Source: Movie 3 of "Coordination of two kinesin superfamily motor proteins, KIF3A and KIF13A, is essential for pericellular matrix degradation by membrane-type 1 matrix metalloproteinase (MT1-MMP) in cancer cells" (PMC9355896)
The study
The authors ask which kinesin motor proteins (KIFs) are involved in moving vesicles carrying MT1-MMP, a membrane-bound enzyme that degrades extracellular matrix, in invasive HT-1080 human fibrosarcoma cells. They use siRNA knockdown, matrix degradation and invasion assays, and live imaging.

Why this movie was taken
It is part of the live imaging of cells expressing tagged MT1-MMP and one tagged kinesin. An HT-1080 cell transfected with MT1-RFP (red, MT1-MMP) and KIF13A-GFP (green, the kinesin KIF13A) sits on gelatin-coated glass; no knockdown is described. Top panel: TIRF microscopy, which selects fluorescence close to the glass, both colours merged. Bottom panel: interference reflection microscopy (IRM) of the same field, where close contact with the substrate generally looks dark. The printed clock runs from 0.0 to 70.5 s; the description says one image every 3 s, but the frame count suggests about 1.5 s. Scale bar 10 µm.

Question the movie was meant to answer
At the cell surface facing the gelatin, where are the MT1-MMP and KIF13A signals, do they coincide, and how do they and the cell's contact area behave over time?

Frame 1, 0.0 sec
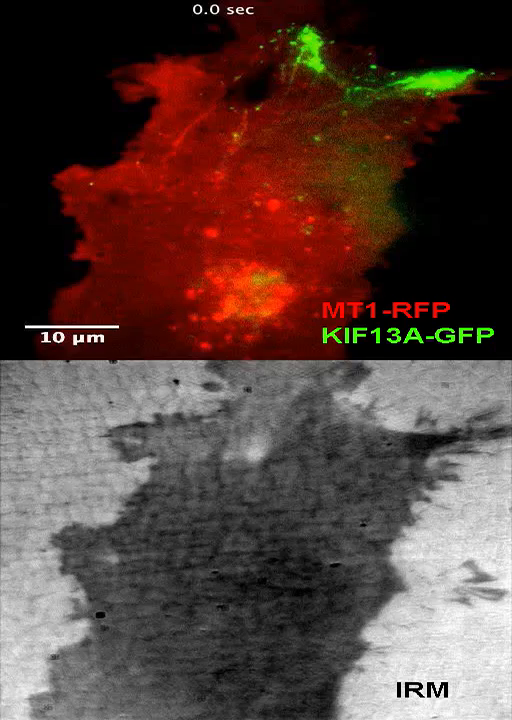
This HT-1080 cell uses MT1-MMP, a membrane-anchored protease, to cut the matrix beneath it, so delivery to the gelatin-facing membrane matters. From other work, MT1-MMP is carried in secretory and endosomal vesicles along microtubules, then fuses into the surface or is recycled after endocytosis. KIF13A is a kinesin-3 motor that walks toward microtubule plus ends, usually at the periphery, and is known to move recycling-endosome membranes and draw them into tubules (PMC9081326). The movie tests whether the two share carriers near the substrate.

At the start, MT1-MMP already spreads across the ventral membrane and fills round vesicles around a dense internal cluster, probably Golgi or pericentriolar endosomes. KIF13A is distributed differently: it is concentrated in two peripheral patches, one inside a pointed protrusion, as expected if motors collect at plus ends, perhaps helped by overexpression. A diffuse KIF13A haze also lies along the flank below the protrusion, probably a cytosolic pool. The signals overlap in part of the central cluster and in a few small puncta, some along thin MT1-MMP-bearing lines that may be tubules or vesicles on microtubule tracks. Most large MT1-MMP vesicles show little KIF13A.

The cell is broadly adherent, with dark IRM contact under most of it and strongly under the KIF13A-rich protrusion. One bright IRM spot matches a gap in the MT1-MMP signal, so the membrane there is probably lifted off the gelatin.

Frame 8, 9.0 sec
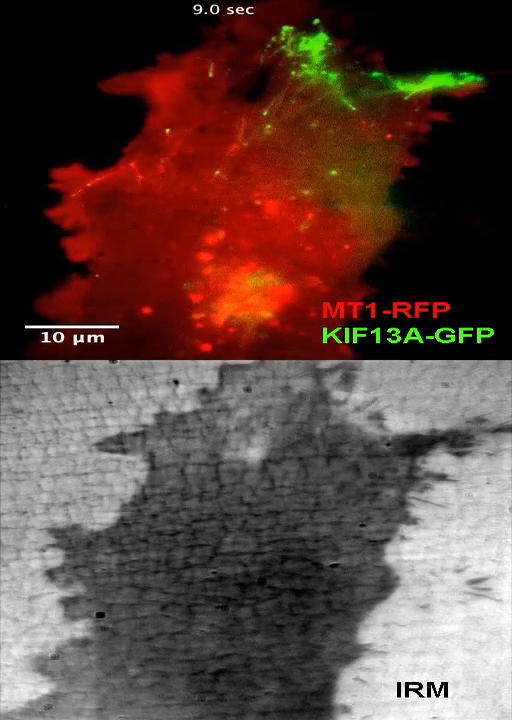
The cell is now drawing MT1-MMP membrane into long, thin carriers that reach its edge, and KIF13A rides on parts of them. Between about 1.5 and 4.5 s, a roughly 7 µm MT1-MMP line links up to a punctum already sitting in an edge lobe, with KIF13A-containing puncta along it. By 9 s the line is brighter and branched at its inner end. Its continuity favours a tubule over separate vesicles. KIF13A probably pulls it along a microtubule, which is unlabelled here; in HeLa cells, making recycling-endosome tubules depends on this motor (PMC9081326).

Carriers move both ways. As the earlier diagonal line fades, by fission, retraction or leaving the TIRF layer, a punctum bright for both proteins appears beside it at 6 s and moves about 2 µm outward by 9 s. On a broader MT1-MMP band nearer the centre, a KIF13A-bright punctum at the inner end instead creeps about 1.3 µm inward between 4.5 and 7.5 s.

Beside the central cluster, a row of round MT1-MMP vesicles builds up by 6 s with little KIF13A, so the overlap is mainly in the thin carriers. KIF13A's edge patch spreads and sends a streak inward.

IRM shows lobes advancing on the tubule-bearing side, with a cleft deepening between them. No fusion event is evident, so delivery there is unproven.

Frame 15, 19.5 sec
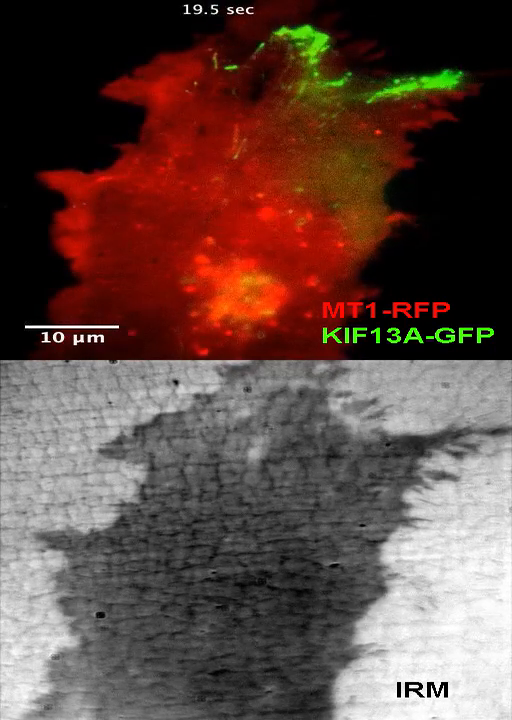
The cell's edge-reaching tubule is now breaking down from its ends, without a visible sign of delivery. A punctum near its outer end, bright for both proteins, persists to 15 s and is gone by 16.5 s; the inner branches fragment and the outer part fades, but a sharp MT1-MMP segment about 3 µm long still lies at the lobe's base at 19.5 s. MT1-MMP in the lobe rises only slowly, as it does in the neighbouring lobe, rather than jumping when the punctum goes. Small-scale fusion with lateral spread remains possible, but so do fission and departure from the TIRF layer.

That lobe meanwhile extends about 1 µm into a point with IRM contact, neighbouring clefts fill in, and the lowest lobe retreats. Actin probably drives this, so the link to delivery is only correlation.

The punctum carrying both proteins that appeared beside the diagonal line travels about 4 µm further outward by 16.5 s, a clearer case of shared transport. Nearer the cell centre, the older MT1-MMP band sharpens into a short line; by 18 s a second line joins it in a V whose KIF13A-bright point faces inward.

KIF13A's scattered puncta gather into an arc near the edge, while its protrusion pool withdraws about 2 µm from the tip although contact there persists. Motor accumulation therefore does not simply mirror adhesion.

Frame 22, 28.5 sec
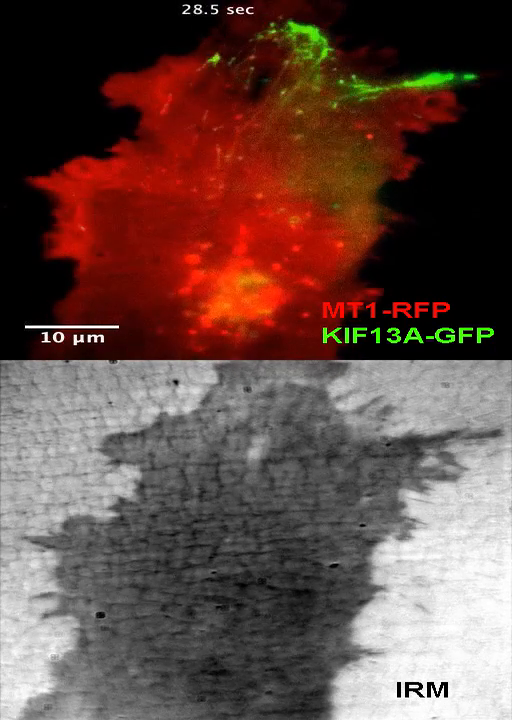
The cell is repeating its carrier cycle: the V of short MT1-MMP lines noted earlier, which also carries KIF13A, persists to about 24 s, then becomes a roughly 7 µm line by 25.5 s. KIF13A is strongest at the line's inner end, which lies about 2.5 µm deeper in the cell than the V's point, so this carrier probably grew inward. By 27 to 28.5 s it has broken into short pieces and puncta, while a fainter thread runs from them toward the KIF13A-rich edge. A motor pulling out a tubule that then divides would explain this, although vesicles sharing a track or segments leaving the TIRF layer could look similar. Nearer the edge, puncta positive for both proteins gather into a brighter cluster, supporting shared carriers, but none clearly fuses.

A large round vesicle beside the central cluster lengthens with little KIF13A signal, so not all MT1-MMP membrane remodelling visibly involves this motor.

In the protrusion, KIF13A withdraws further until 25.5 s, then a thin KIF13A tip reaches back out by about 2.5 µm. Its total signal there still falls by about a quarter over the interval, so only its reach recovers. IRM shows broad lobes replacing spikes below the protrusion and filling clefts on the opposite side, probably through actin-driven spreading; MT1-MMP is present throughout the new contact.

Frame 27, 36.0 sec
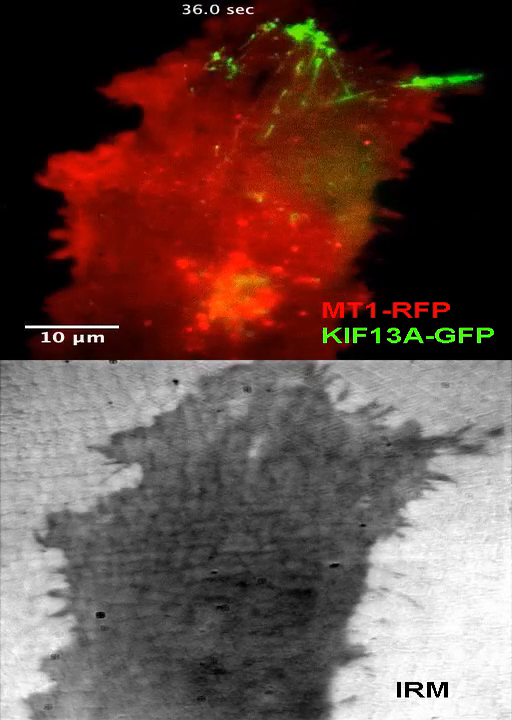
The cell now connects its interior to the KIF13A-rich edge by one long MT1-MMP thread, extending the faint one noted earlier. From 30 to 33 s it lengthens and sharpens to nearly 15 µm, with KIF13A along it and strongest near its inner end; by 34.5 to 36 s it has dimmed, leaving puncta and short rods, several clearly KIF13A-positive. This third round strengthens the idea of tubules being pulled and divided along a common track, though separate vesicles queuing on one microtubule remain possible, and none visibly fuses.

KIF13A itself reorganises. Its arc condenses into a clump with streaks pointing inward, the edge cluster noted earlier separates into several puncta, and the band feeding the protrusion thins into a gap, leaving a distal rod. Motors are probably redistributing among microtubule ends.

IRM shows contact advancing about 2 µm beside the clump and filling the cleft toward the protrusion, with MT1-MMP present there. Contact beneath the outer protrusion becomes patchier, and on the opposite flank a point retracts while short spikes form, so adhesion turns over even where little KIF13A is visible.

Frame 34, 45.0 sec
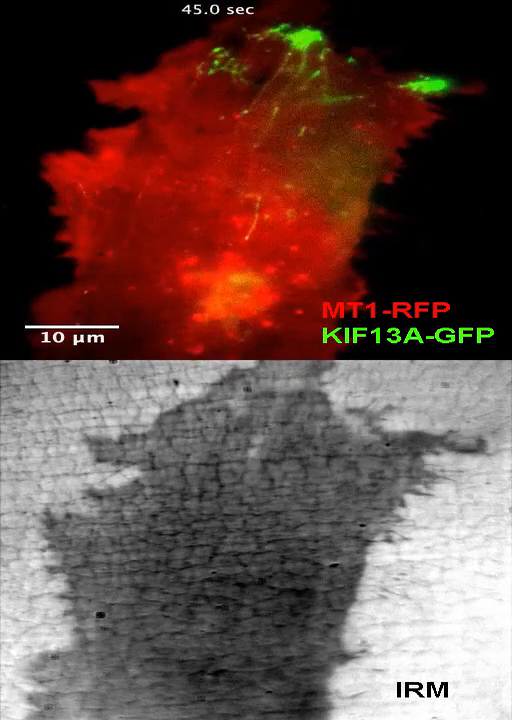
The cell now grows a carrier inward in plain view. An elongated patch near the central cluster carries both proteins at 36 s, and by 37.5 s it has sent out a thin MT1-MMP tubule about 2.5 µm long with a KIF13A-bright tip. Growth then slows, reaching roughly 5 µm by 45 s as the tubule bends and thins while still attached, which is stronger evidence for tubulation than separate vesicles. Its tip points toward the central cluster, so KIF13A cargo does not only head for the edge clump; local microtubules may have mixed polarity, or dynein may pull.

On the opposite flank, a short MT1-MMP line with a KIF13A-positive outer end is brightest at 39 s, then dims while a fainter line reaches into the neighbouring lobe by 45 s, without clear fusion. KIF13A-bearing carriers thus also reach that side.

KIF13A's edge clump rounds up, and its protrusion pool shortens by about 3 µm from the tip, leaving MT1-MMP there. IRM shows the outermost protrusion contact drawing back about 2 µm as well, so part of the withdrawal may accompany retraction. A lobe containing MT1-MMP narrows the opposite-flank cleft.

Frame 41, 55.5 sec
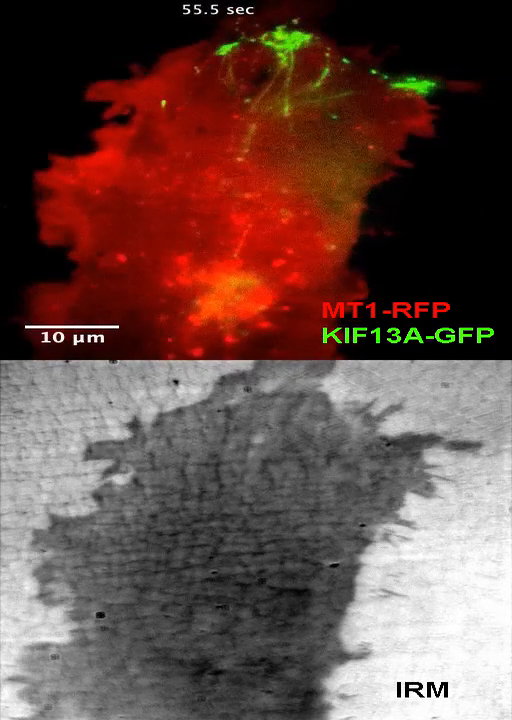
The cell is strengthening KIF13A streaks that run inward from its edge clump. Between 46.5 and 49.5 s a streak already joining the clump to an inner rod brightens into an MT1-MMP-positive line over 10 µm long ending in a punctum, and others appear beside it; by 54 s a KIF13A strand reaches 7 µm inward to a bright tip. The lines converge on the clump, consistent with shared microtubule tracks, so this may be retrograde return, probably by dynein, or new cargo loading. The first line then blurs without visible fusion.

The inward tubule has probably divided: by 46.5 s its outer part has faded, while a shorter piece keeps its KIF13A-bright tip and creeps about 2 µm toward the central cluster before dimming. Its outer part could instead have left the TIRF layer.

On the opposite flank, a rod bright for both proteins appears beside the cleft at 51 s and moves about 1.6 µm outward by 55.5 s. IRM shows that flank's spikes becoming MT1-MMP-containing lobes, advancing about 2 µm, and the cleft nearly closing. Contact in the protrusion thins behind its tip, leaving a nearly isolated distal patch, and KIF13A puncta line the edge between protrusion and clump by 54 s, perhaps exchanging between the two pools.

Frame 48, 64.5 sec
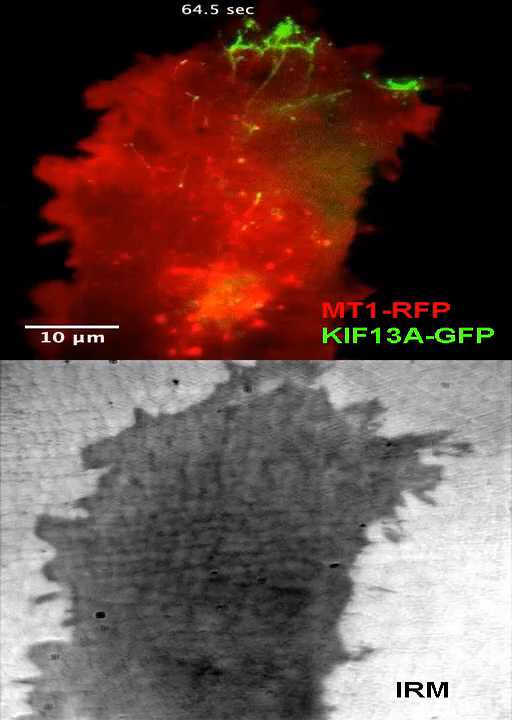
The cell now shows carriers reversing beside the central cluster. A KIF13A-rich rod appears at 57 s on the edge-facing side; by 58.5 s a similar rod lies about 5 µm further in, abutting the remnant of the inward tubule. If it is the same rod, it ran inward at about 3 µm/s, fast enough for dynein. It creeps about 1 µm further in by 60 s, beside a dimmer MT1-MMP piece, then turns and travels roughly 3 µm outward by 64.5 s. A cargo carrying both motors would do this; purified dynein and a kinesin-3 on one vesicle reverse in the same way (PMC10662051).

The opposite flank is as busy. The rod from the cleft continues about 2.5 µm outward by 63 s and is gone by 64.5 s, with no MT1-MMP patch left behind. An MT1-MMP line seen from 58.5 s grows to about 3 µm behind a KIF13A-bright tip that advances inward, and another line forms nearer the edge by 63 s, so tubules there also point both ways.

The KIF13A clump breaks into puncta, then a roughly 9 µm KIF13A strand links its streaks parallel to the edge, while the inward strand's bright tip fades. IRM shows the opposite-flank cleft closing, but lobes below it retreat up to 3 µm, leaving spikes and an isolated contact. The protrusion's distal patch reconnects, then splays into thin contacts as KIF13A withdraws from the tip.

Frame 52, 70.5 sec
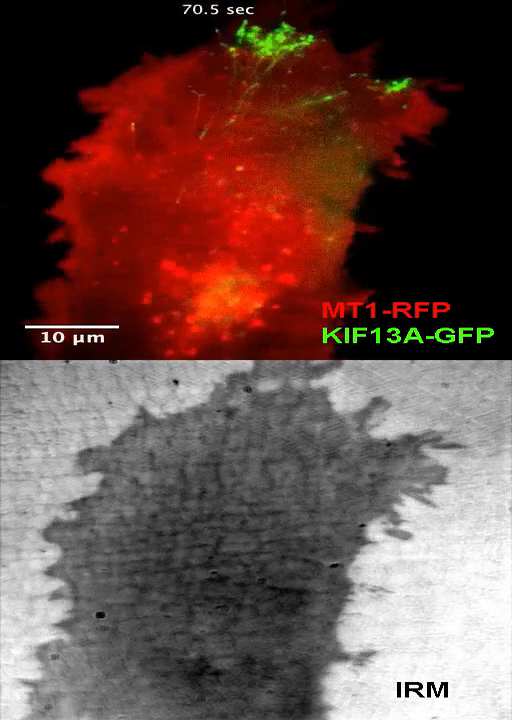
The cell moves one MT1-MMP carrier along as a unit. On the opposite flank, a line tipped with both proteins advances about 2 µm, slowing as it goes, while its inner end catches up, leaving a shorter, straighter rod. A detached tubule pulled from its tip, probably by KIF13A, would do this, although its tail could instead have left the TIRF layer. Nearby, a KIF13A-positive tip creeps almost 2 µm inward and dims, so motor-bearing carriers again move both ways.

The outward rod noted earlier advances about 1 µm as a punctum by 66 s, stalls, then vanishes by 69 s. No MT1-MMP spread marks fusion, so release or departure from the TIRF layer is equally possible.

Beside the central cluster, an elongated MT1-MMP structure rounds up with little KIF13A. The edge clump's linking strand collapses into a compact network. IRM shows flank lobes retreating about 1 µm into spikes and the protrusion's tip contact shortening, so adhesion keeps turning over.

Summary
This HT-1080 cell keeps MT1-MMP across its ventral membrane, in round vesicles around a central cluster, and in transient thin carriers, many bearing KIF13A. KIF13A concentrates at one edge and in a protrusion, as expected of a plus-end-directed motor, though microtubules are unlabelled. Carriers form repeatedly: an edge-reaching line at 1.5-9 s has shrunk to a short segment by 19.5 s, and others lengthen then break up at 24-28.5 s and 30-36 s. Motors probably pull tubules that later divide. The clearest tubule grows inward from an elongated patch at 37.5-45 s with a KIF13A-bright tip; other KIF13A-bright inner ends appear at 18-25.5 s and 58.5-70.5 s. Carriers with both proteins also move outward, by about 6 µm at 6-16.5 s and 4 µm at 51-63 s, and one rod reverses at 57-64.5 s. Transport is therefore bidirectional, perhaps with dynein or mixed microtubule polarity. KIF13A leaves much of the protrusion by 70.5 s as the protrusion itself shortens. Meanwhile lobes and spikes advance and retreat, probably through actin, and the contact retreats several micrometres along the flank below the protrusion.

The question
The movie answers it partly. MT1-MMP lies across nearly the whole contact area, in vesicles and in thin carriers; KIF13A is mostly peripheral, with a diffuse pool on one flank. They coincide in puncta, short rods and tubule tips (1.5-16.5, 25.5-36, 37.5-45, 51-70.5 s) and partly in the central cluster, but most large round vesicles show little KIF13A. Joint movement, best at 6-16.5, 37.5-45 and 51-70.5 s, supports shared carriers. Contact changes throughout, yet MT1-MMP fills new lobes on flanks with little KIF13A, so contact does not simply follow the motor. No frame shows clear fusion: MT1-MMP does not jump where carriers end, and without knockdown or degradation readouts the movie cannot show that KIF13A is required for delivery.

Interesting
First, inward-growing tubules with KIF13A-bright tips (37.5-45 s, and on the opposite flank from 58.5 s) and the rod that reverses may mean that KIF13A membranes use oppositely oriented microtubules or carry dynein too. Reversals occur when purified dynein and a kinesin-3 share a vesicle (PMC10662051). I am sure of the inward growth, less so of the rod's fast inward step at 57-58.5 s, and not of the motor. Labelled tubulin with EB3 comets, plus acute dynein inhibition, would test this.

Second, KIF13A in the protrusion falls by more than 80% between 0 and 70.5 s, and its tip draws back about 8 µm while the contact's tip retracts at least 5 µm. MT1-MMP remains in the shortened protrusion. Microtubule retraction or lost motor anchoring could explain this; the edge clump stays bright, so bleaching is unlikely, but TIRF depth might contribute. I am confident of the loss, not its cause. Imaging microtubules with wide-field KIF13A would separate these.

Third, the bright IRM spot shrinks steadily to almost nothing by 70.5 s while MT1-MMP refills the matching gap. The cell may be resealing a lifted membrane patch onto gelatin. I am confident of closure, not of its cause. Fluorescent gelatin, a neutral membrane dye and an actin marker would distinguish re-adhesion from a matrix hole or MT1-MMP exclusion.

